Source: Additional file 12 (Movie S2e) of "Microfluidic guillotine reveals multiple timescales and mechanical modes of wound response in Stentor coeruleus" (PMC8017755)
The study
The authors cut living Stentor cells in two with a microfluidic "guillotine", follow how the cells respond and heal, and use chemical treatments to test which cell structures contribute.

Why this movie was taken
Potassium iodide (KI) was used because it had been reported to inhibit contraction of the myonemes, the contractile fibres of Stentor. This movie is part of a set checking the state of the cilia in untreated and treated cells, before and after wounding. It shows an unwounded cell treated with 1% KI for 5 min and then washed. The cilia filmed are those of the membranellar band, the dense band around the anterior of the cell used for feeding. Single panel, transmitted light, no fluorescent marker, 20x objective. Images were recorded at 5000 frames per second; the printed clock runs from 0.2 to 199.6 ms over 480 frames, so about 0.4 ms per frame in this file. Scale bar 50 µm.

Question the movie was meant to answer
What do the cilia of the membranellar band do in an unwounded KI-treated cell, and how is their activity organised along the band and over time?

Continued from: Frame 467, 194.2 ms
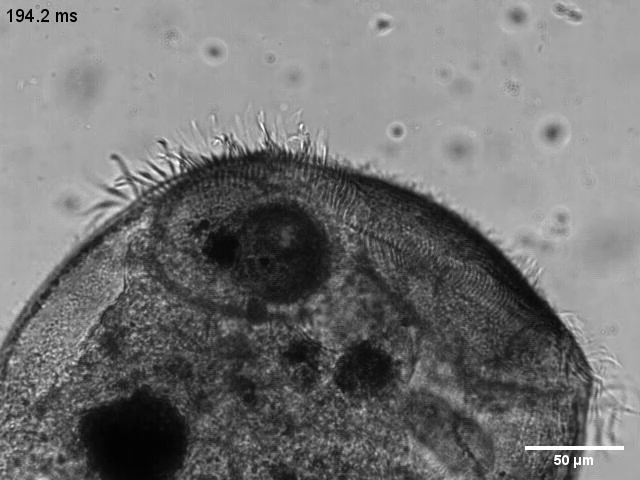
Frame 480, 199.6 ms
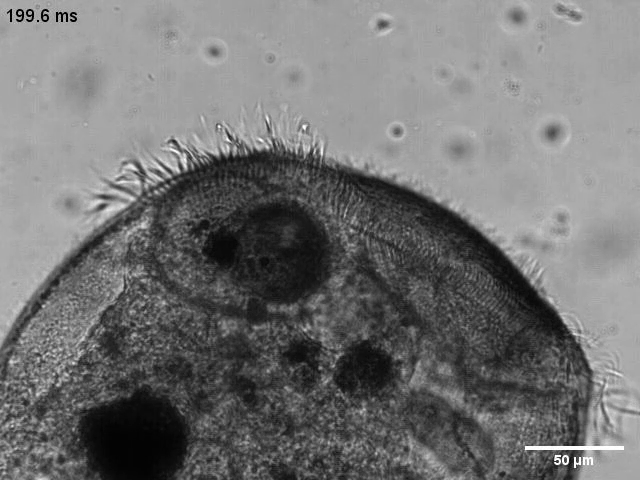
The membranellar band is still relaying its beat as the record ends. At the near end, a bundle throws its raised tip outward by about 196 ms, leaving splayed cilia, and neighbours just ahead bend into a new arch by 198-199.6 ms. In the next crest, one hook fades and another stands about 5 µm nearer the far shoulder. At the apex, a low hook lifts its curled tip about 6 µm with almost no sideways shift, again like a bend travelling tipward through progressive dynein sliding. Other apical crests gain only 1-3 µm. At the far shoulder, upper cilia curl while lower ones change from trailing to curved.

Over 200 ms, then, this KI-treated cell sustains metachronal waves of roughly 0.45-0.6 mm/s, with crests about 17-26 µm apart and a beat of about 26 per second that barely varies over five cycles. The far-shoulder cilia repeat every 36-37 ms, slightly faster than the 38-39 ms of the apical band. Dynein motion and phase coupling survive KI. The rate lies above the 16 beats per second measured in one untreated Stentor (PMC7017328), but without an untreated cell here, subtle slowing cannot be excluded. The body never contracts, so myoneme inhibition remains untested.

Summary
The membranellar band is a row of membranelles, plates of cilia driven by axonemal dynein. Each bends and unbends in place slightly later than its neighbour, so a metachronal wave passes along the band. The cell still had its cilia after KI (0.2 ms), and by 9.6 ms they were clearly beating.

By 20.2 ms, crests of hooked cilia were advancing over the apex toward the far shoulder, and they did so to the end at about 0.6 mm/s behind the apex, slowing to 0.45-0.5 mm/s over it. Gaps narrowed in the same places, from 21-26 to 17-20 µm. Arch, hook and backward swing recurred every 6-8 ms about 3.5-4 µm further along (clearest at 160-178 ms). That step matches the 3.6 µm spacing of the membranelles, so each handover is probably one membranelle, and about six make up one wave. At 181-194 ms, graded arches at the near end became a new crest.

By 39 ms the starting crest pattern had returned, and it kept returning every 38-39 ms, about 26 beats per second, through the five cycles recorded. Far-shoulder cilia repeated every 36-37 ms, about 27-28 per second. The body never contracted.

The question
The cilia of the KI-treated band beat throughout, at one steady rate along the apical fringe, and neighbouring membranelles keep an ordered phase, forming several crests at once. The spaced crests at 51.4, 100.2 and 160.2 ms show the spatial order, the series from 160.2 to 178 ms shows handover, and pairs 38-39 ms apart, such as 160.2 and 199.6 ms, show the repeating cycle.

The movie answers clearly that beating and local coordination persist after KI. The rate is not lower than in untreated cells: the untreated cell in this study's companion movie beats at about 25 per second, and 16 per second with a 0.58 mm/s wave has been reported for another (PMC7017328). With one cell each, a small effect cannot be excluded. Without a contraction stimulus, myoneme inhibition remains untested here.

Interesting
1. Near-end tips swing back at about 2-2.5 mm/s while the wave travels the other way at about 0.5-0.6 mm/s. I am confident about the opposition, not the stroke's identity: unrolling may include recovery, and in a developing Stentor band the beat was described as perpendicular to the wave (PMC7017328), so much of the stroke may lie out of this view. Filming from above with tracer beads would show which phase drives flow.

2. Crests move faster and lie further apart behind the apex than over it, always in the same places and at one beat rate, with no phase slip visible. Membranelles may be packed more closely over the apex, or the band may turn in depth there and look compressed; the striations also look closer there, but less clearly. Imaging the band face-on, or staining basal bodies, would separate these.

3. Far-shoulder cilia form long loops and trailing curves rather than compact hooks, and beat about 7% faster than the apex. They may belong to a distant part of the band that is not rigidly locked to the apical part, or be a different set of cilia; the viewing angle may explain their shape but not their rate. I am moderately sure of the rate difference, since it builds up over four cycles. A longer recording that follows the band from mouth to free end would show whether frequency changes gradually or in a step.

